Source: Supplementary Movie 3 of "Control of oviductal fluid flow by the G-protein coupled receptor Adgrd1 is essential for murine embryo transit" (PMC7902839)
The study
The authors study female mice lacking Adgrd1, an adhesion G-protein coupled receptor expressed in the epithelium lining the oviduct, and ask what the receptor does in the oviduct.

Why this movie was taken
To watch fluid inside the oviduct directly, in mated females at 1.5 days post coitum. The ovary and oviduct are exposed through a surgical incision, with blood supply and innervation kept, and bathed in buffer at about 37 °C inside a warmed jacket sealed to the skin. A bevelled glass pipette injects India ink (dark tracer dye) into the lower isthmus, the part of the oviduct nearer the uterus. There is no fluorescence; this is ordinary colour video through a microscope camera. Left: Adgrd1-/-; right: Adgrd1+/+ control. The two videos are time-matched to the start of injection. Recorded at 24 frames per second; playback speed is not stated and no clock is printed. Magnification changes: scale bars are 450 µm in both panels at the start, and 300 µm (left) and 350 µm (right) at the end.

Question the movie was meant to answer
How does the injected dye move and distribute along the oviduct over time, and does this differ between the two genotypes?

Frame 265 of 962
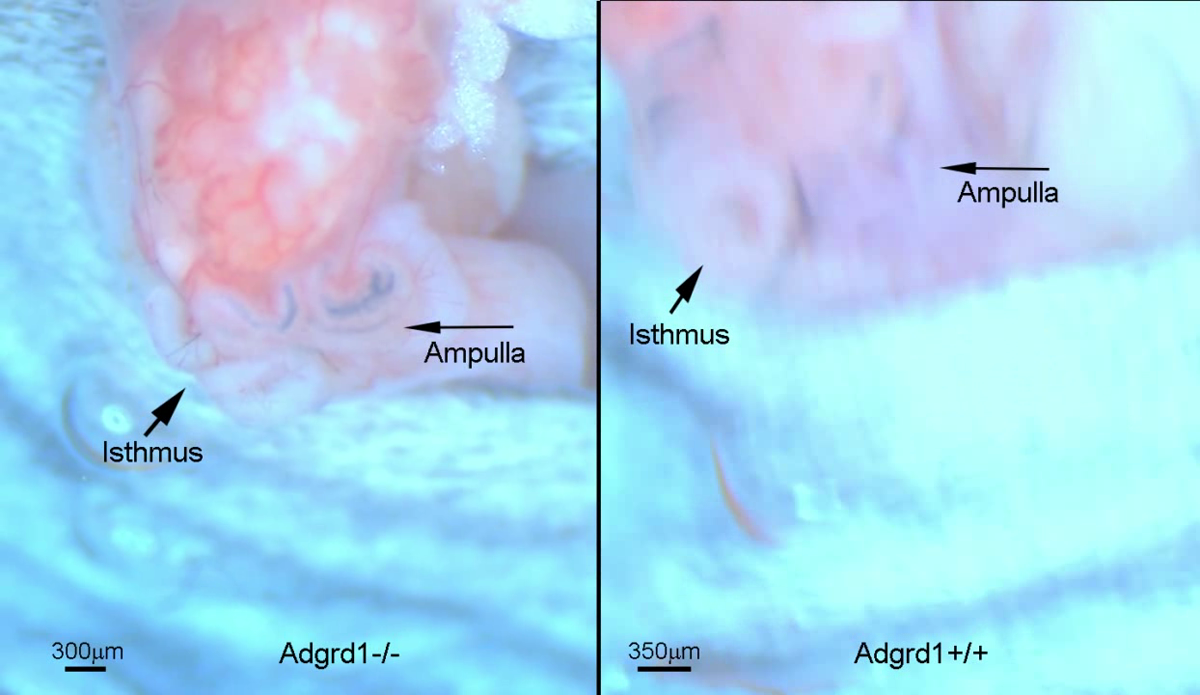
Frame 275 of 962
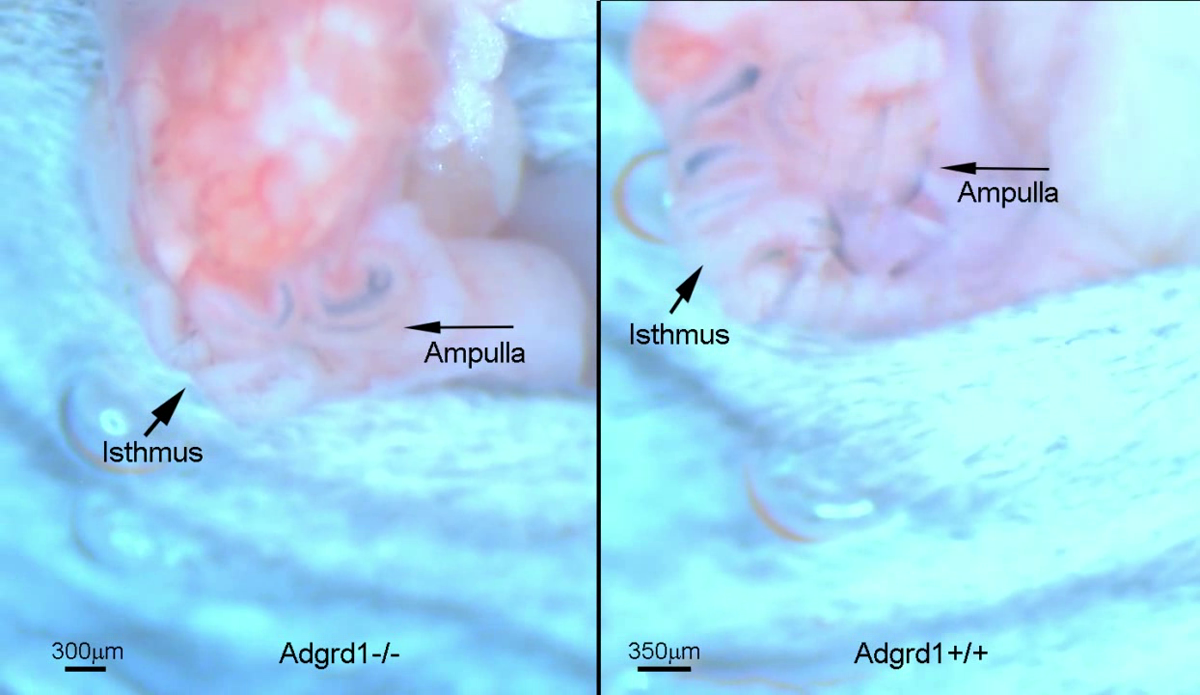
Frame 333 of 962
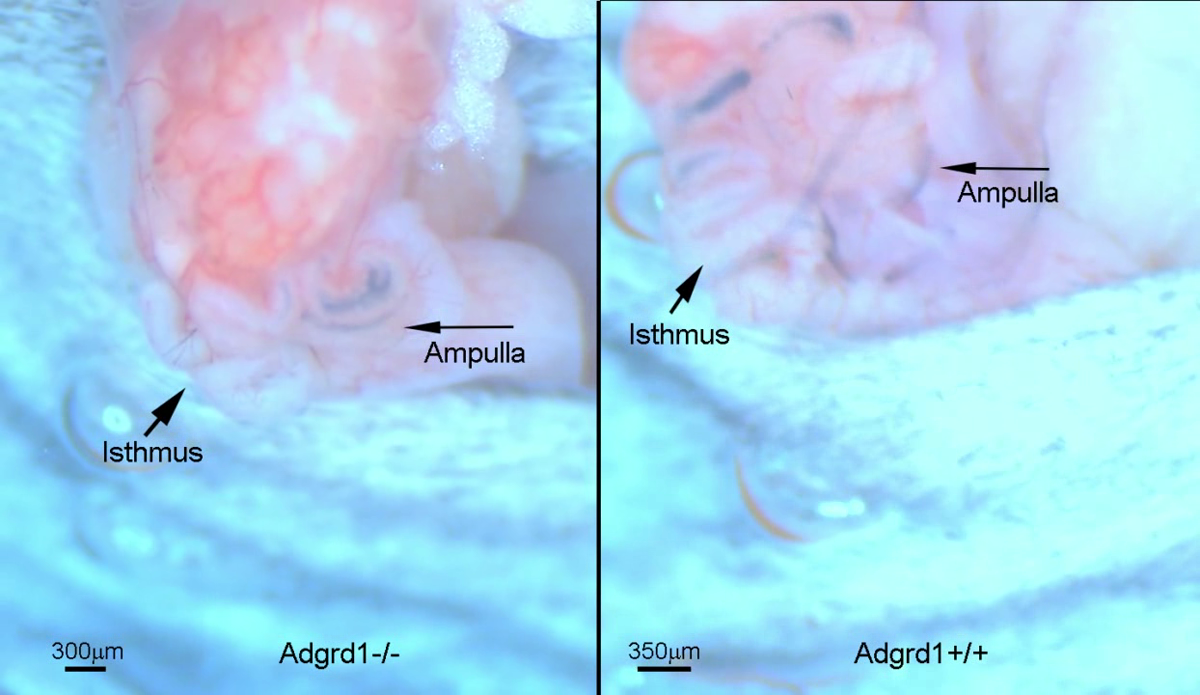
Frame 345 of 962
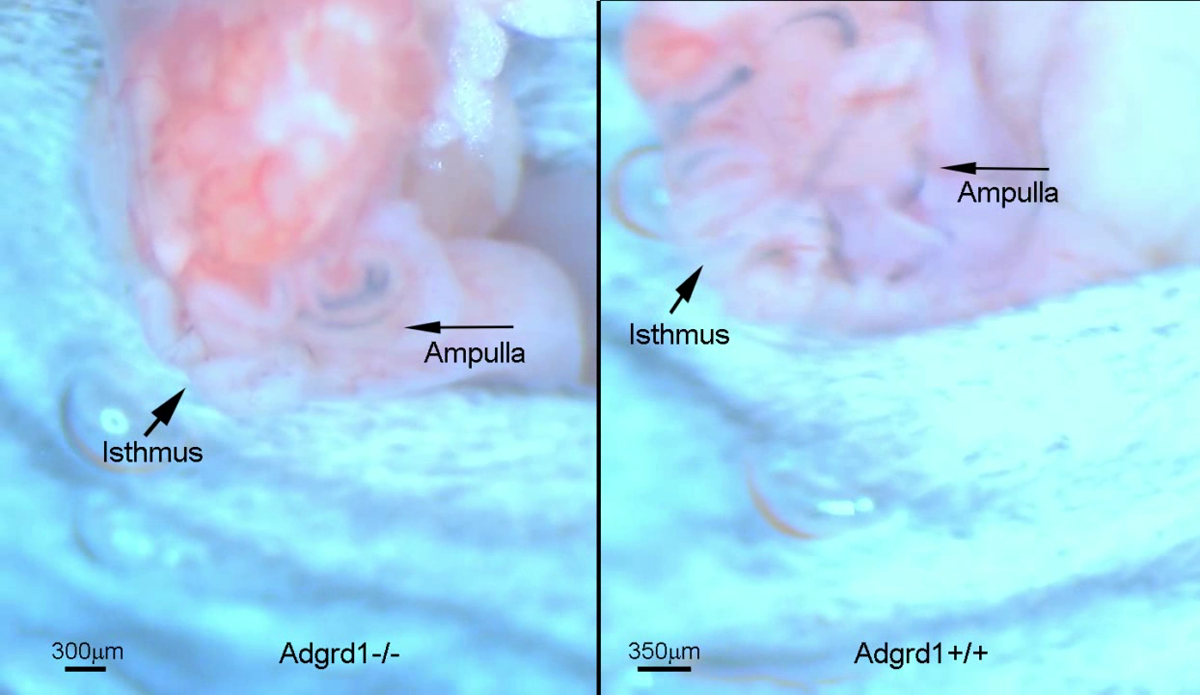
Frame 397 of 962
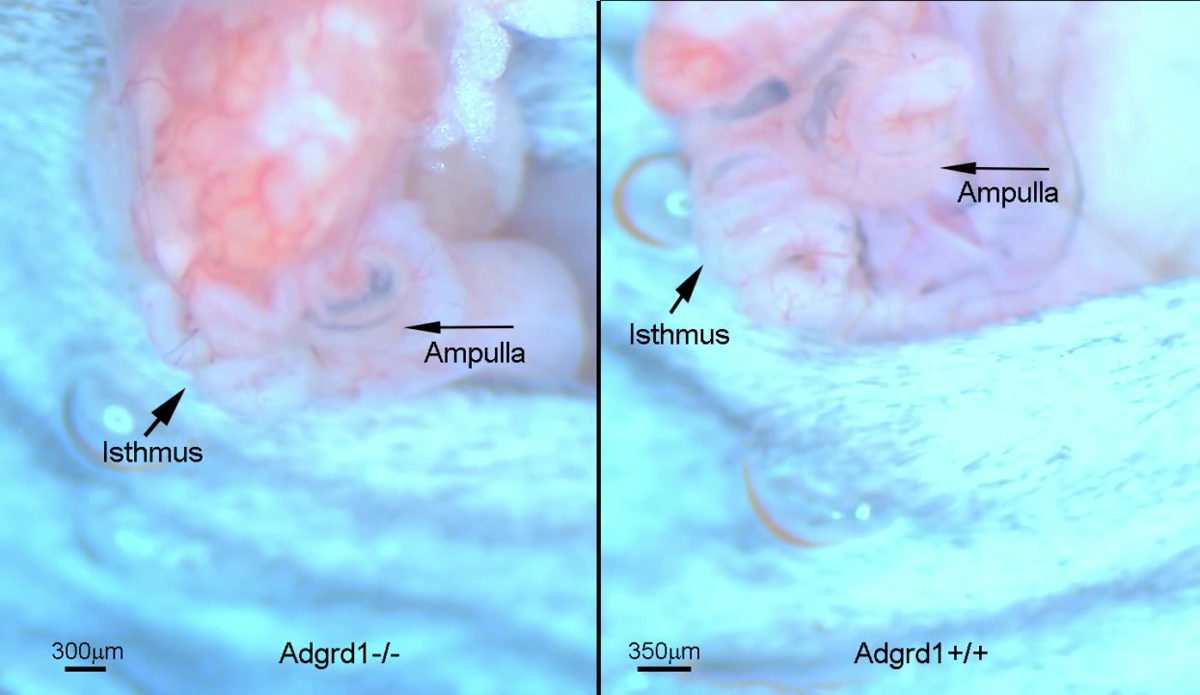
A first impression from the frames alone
Control ink shuttles to and fro between neighbouring segments instead of passing straight through. Seen: the wedge and crescent empty and fill in opposition (about 245-261, 319-345, 412-441, 503-541). The wedge later re-darkens while the isthmus curves behind it hold almost no ink (543-563, 619-657, 939-961). The likeliest refill is ink returning from the ovarian side. Inference: this short stretch near the isthmus-ampulla transition behaves as a pendular mixing chamber with only a weak ovary-ward bias. That could hold and rock embryos before release instead of conveying them. The background asks about distribution and direction but does not predict local oscillation at this boundary.

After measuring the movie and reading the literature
Control oviduct ink sloshes both ways while advancing
In one normal mouse oviduct, ink in a loop of the upper isthmus repeatedly fills and empties about every 80 movie frames, sliding back towards the uterine end of the loop as it empties while dye overall advances towards the ovary, much like the to-and-fro motion already reported for this part of the tube.

The first reader saw ink in the control oviduct rocking between two loops and proposed a pendular mixing chamber. Two tests this needs cannot be run here: there is no second control animal and no movie with relaxed muscle. Everything below is one oviduct.

The rocking is real. After stabilising on blood colour and measuring ink in the red channel, one upper-isthmus loop, the wedge, refills in six of six late windows, about every 80 frames, long after the pipette has gone. Unstained-vessel contrast also varies, but with a quarter or less of the relative swing. Breathing has a similar interval, but the pulses drift through the breathing cycle.

The description needs changing. Wedge and crescent do not alternate: their zero-lag correlation is -0.39 early and 0.04 late. They are phase-shifted, arc first, crescent 26 frames later, wedge head 20 after that. As the wedge empties, its ink slides towards its uterine end in five of five late cycles, by 21-42 pixels, more than the surrounding tissue moves. Streaks also leave ovary-ward, and in eight of nine cycles the two exits come within 16 frames of each other, but a shift test gives p 0.054, so two-ended emptying is suggested, not shown. Net movement is ovary-ward, into the band and coil.

The refill source is unsettled. In two early refills the uterine-end pool shrinks as the wedge darkens, favouring uterine-side supply. Late refills start at the ovarian tip with little visible ink behind, as reflux predicts. Yet the connecting arc stays at floor in six of six, and the wedge half-fills before the crescent half-empties in six of six. A hidden stretch of tube is as likely. No embryos are visible, so holding or rocking them is untested, and muscle as the cause is inferred.

The paper reports saltatory ovary-ward boluses and plots a pulsatile control kymograph whose patches vanish and reappear, but its text and one-way model do not mention return. A later study states that ink in the mouse lower and middle isthmus moves to and fro before steady flow to the ovary, and a review says oviduct fluid moves forward and backward by peristalsis. The mutant loops that keep ink hardly oscillate, which fits the paper's contrast, from one panel.

Verdict: a measurable example, at 1.5 dpc near the ampulla, of known to-and-fro isthmic movement. The measured uterus-ward slide is the modest addition; the reflux chamber is an open hypothesis.

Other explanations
1) Hidden isthmus stretch supplies each late refill (repeated forward transport, no ovarian return): about 45%, not excluded; the tube dives out of view at the wedge's ends, and the arc never shows returning ink (0 of 6). 2) Focus or tilt: about 4% as the cause; vessel contrast varies less, moving streaks and fronts are seen, local tissue motion is smaller than the ink slide. 3) Breathing as pacemaker: about 8%; jolts come every 62-94 frames, a similar period, but arc-pulse phase runs 0.86, 0.85, 0.06, 0.20, 0.37, 0.54, 0.62, 0.63, 0.80 (Rayleigh p about 0.58; nine events, so a low-power test). 4) Ink stuck to the epithelium, which the authors mention for a dye, revealed and hidden as the lumen opens and closes: could explain head-first reappearance without flow, about 10%; it does not explain the travelling streaks. 5) Leaked ink in the bath: real for moving strands (diagonal strand 321-371, tissue spike near 360), not for the wedge. 6) Crescent clipped by the frame top from about 495: weakens late crescent values.

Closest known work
Nearest: PMC13128679 (opened): ink injected in the mouse lower isthmus in vivo 'moved toward the ovary in the lower and middle isthmus while exhibiting a to-and-fro motion', then one-way flow beyond the middle isthmus. Same tracer, site and behaviour; differs in stage (around ovulation, not 1.5 dpc). Left as new: sloshing at 1.5 dpc in loops just before the ampullary coil, with the uterus-ward slide measured in 5 of 5 late emptyings. PMC9040664 (opened): review, oviduct fluid 'constantly moving forward and backward by peristalsis', citing Hino & Yanagimachi 2019, which the searches did not return, so its 1.5-dpc films are unchecked and may already show this. PMC7902839 (source, opened): saltatory dye, pendular beads.

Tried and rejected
Zero-lag opposition (rejected late). Breath locking (not found). Focus (insufficient). Local tissue drift as cause of the uterus-ward slide (too small). Pool-arc coincidence as proof of two-ended emptying (p 0.054-0.14, not significant). Ink conservation not attempted: crescent leaves the frame, parts of the tube are hidden, index is not linear. First crop script failed and was rerun. Movie 2 not available.

